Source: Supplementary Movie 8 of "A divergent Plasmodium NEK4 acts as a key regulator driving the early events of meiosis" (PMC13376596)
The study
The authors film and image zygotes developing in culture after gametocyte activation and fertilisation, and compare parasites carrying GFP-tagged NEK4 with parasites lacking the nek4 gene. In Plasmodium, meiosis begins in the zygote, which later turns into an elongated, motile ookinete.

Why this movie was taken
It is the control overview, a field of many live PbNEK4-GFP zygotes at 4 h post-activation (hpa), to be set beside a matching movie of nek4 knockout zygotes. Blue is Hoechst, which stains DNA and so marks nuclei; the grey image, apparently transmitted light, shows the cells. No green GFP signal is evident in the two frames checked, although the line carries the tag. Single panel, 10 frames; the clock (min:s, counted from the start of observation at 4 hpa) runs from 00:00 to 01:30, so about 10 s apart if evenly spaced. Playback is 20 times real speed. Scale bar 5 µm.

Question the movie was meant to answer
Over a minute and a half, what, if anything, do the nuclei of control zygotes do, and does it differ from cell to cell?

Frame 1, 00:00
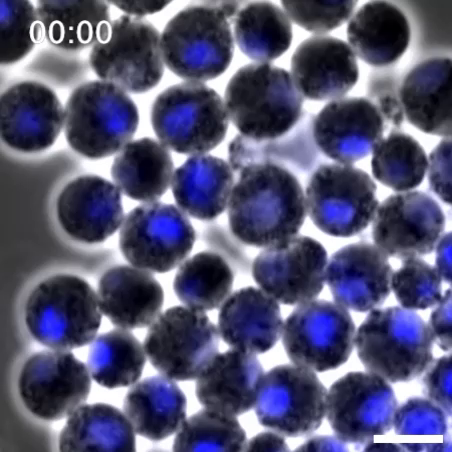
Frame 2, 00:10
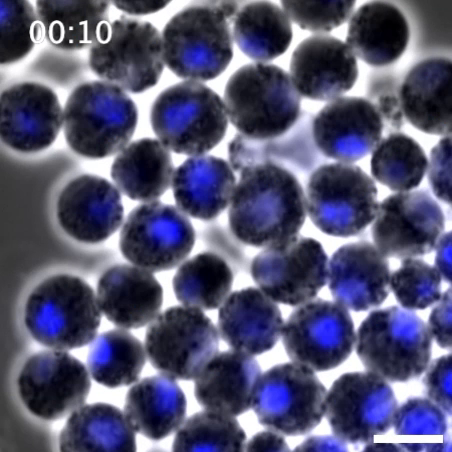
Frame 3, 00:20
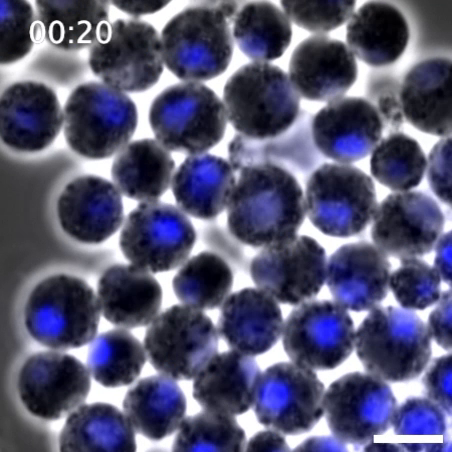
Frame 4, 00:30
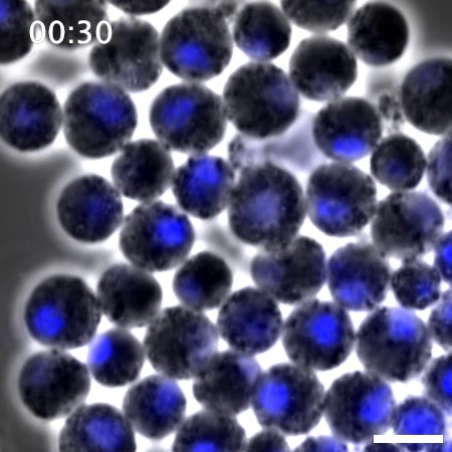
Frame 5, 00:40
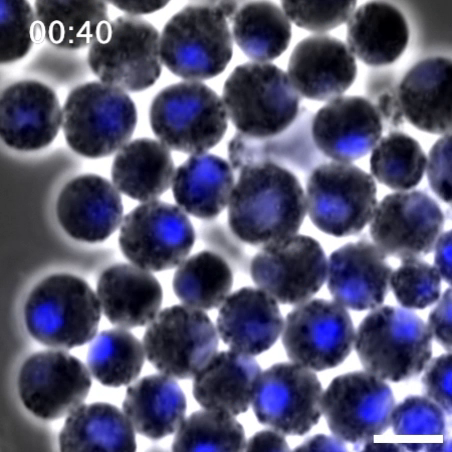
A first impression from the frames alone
One nucleus spreads, wanders and then regathers near its starting place in about 80 to 90 s. Seen: the DNA is compact and bright at 00:00, broad and dim from 00:10 to about 01:00, better defined at 01:10, and compact and bright again at 01:20 to 01:30, almost back where it began. Inference: this could be one slow cycle of a nuclear oscillation, or an elastic return after a pull; coupled change of shape, brightness and position is more than random jitter would predict. A non-spherical nucleus turning through the focal plane could give the same sequence.

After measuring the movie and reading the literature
Nucleus looks spread, but may just be turning
In one malaria zygote the stained nucleus dims and widens, then looks compact again near its starting place within 90 seconds; its measured outline fits an elongated nucleus turning in depth, partly out of focus, somewhat better than one that truly spreads and regathers, but no depth images exist to decide.

One nucleus in this control field does what the first reader saw. Over 40 s its peak Hoechst signal falls by about 42 % while its half-maximum area grows by about half; both recover by 80 to 90 s, and the centroid, after moving about 0.8 um, ends about 0.16 um from its start. Drift, repeated frames and a field-wide focus change do not explain it. By a fixed rule, 2 of 24 nuclei here make such an excursion. The nucleus does not regain its first state, however: it starts elongated and ends round.

The test that would settle the cause, depth imaging with a marked pole, cannot be run on this film. What can be measured favours turning, modestly. Brightness and area move in opposition, the short axis stays at 23 to 28 px, and the long axis shortens from 39 to 27 px, so the round end image looks like an elongated body seen end-on. Blurring a sharp frame until equally dim gives edges softer than those seen. Against this, ideal turning predicts a peak fall of about 30 % where 46 % is seen, the summed signal dips 25 %, edges sharpen late in the film, and the in-plane axis wobbles instead of turning steadily. Some defocus or real deformation is therefore likely too. I put turning with some defocus at 62 %, true stretch and recoil at 23 %.

An oscillation is not supported: one excursion has no period. In movies 2 and 4, 26 nuclei followed for 9 min gave 78 series with 0 to 2 % significant by the peak test and 3 to 10 % by the band test, against 61 to 76 % when a full-size 90 s wave was added. Half-size waves were mostly missed, and those cells are at 2 hpa, not 4. A confined random walk returns this closely in 5.7 % of cases, so one in 24 nuclei is unremarkable. The knockout film has 0 of 18 by the same rule, but its nuclei brighten through the film and the number is too small to compare.

The source paper already reports moving, elongated nuclei led by the MTOC, likens them to the yeast horsetail, scores how many move, and enlarges this very cell in Movie 9. I found no plot of such an episode. Nuclear rotation in mouse meiosis and horsetail movement in yeast are the nearest relatives opened. What remains is one example of a reported movement, with a caution against reading dimming and widening in a single plane as decompaction.

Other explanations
1. True deformation and recoil after an MTOC pull, about 23 %. For: Fig. 2b shows strongly stretched nuclei led by the EB1 focus; the peak falls more than turning predicts. Against: fairly constant minor axis; the end shape is rounder than the start. Untested: no pole marker is visible in this movie. 2. Focus change alone, about 8 %. For: widefield, peak x area varies less than either factor, edges sharpen late. Against: middle frames stay elongated and have firmer edges than blurred copies; other nuclei do not dim together, which excludes stage focus but not one nucleus moving in depth. The blur also smooths noise, so texture is not used as evidence. 3. One cycle of an 80 to 90 s oscillation, about 3 %. One cycle cannot show a period. In 78 series (3 per nucleus, 26 nuclei, not independent) from movies 2 and 4, p<0.05 in 2 % and 0 % by the peak test and 10 % and 3 % by the 60 to 140 s band test; the 10 % in movie 2 is above the nominal 5 %. An injected full-size 90 s wave was found in 61 to 64 % (peak) and 72 to 76 % (band), a half-size one in only 10 to 19 % and 36 to 43 %. Those zygotes are at 2 hpa, so 4 hpa is untested. 4. The return near the start as chance: compatible with any of the above; 1.9 % for a free walk, 5.7 % for a confined one, so about 0.5 to 1.4 in 24 nuclei.

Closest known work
PMC13376596 (opened, source): nearest; same cell shown, same movement and elongation; does not describe this spread-and-return episode. PMC12776498 (opened, preprint): same claims. PMC4263375 (opened by keyword): microtubule-dependent nuclear rotation in mouse meiotic prophase; like the turning reading, different organism. PMC4359684 (opened by keyword): fission-yeast horsetail nucleus, elongated, oscillating by dynein pulling; there the oscillation is established, here it is not. PMC2671556: could not be opened. Left as new: only the single-nucleus description, with no established mechanism.

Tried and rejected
Drift, repeated frames, global focus or exposure change. Defocus-only simulation. Periodicity search with AR(1) null and injected positive control. Excursion detection in movies 2 and 4: two hits not counted, unstable segmentation and display-limited peaks. Main against knockout step size (2.03 against 1.55 px median): not used, knockout drift and brightening uncorrected. Phase texture of the cell: no matching trend.

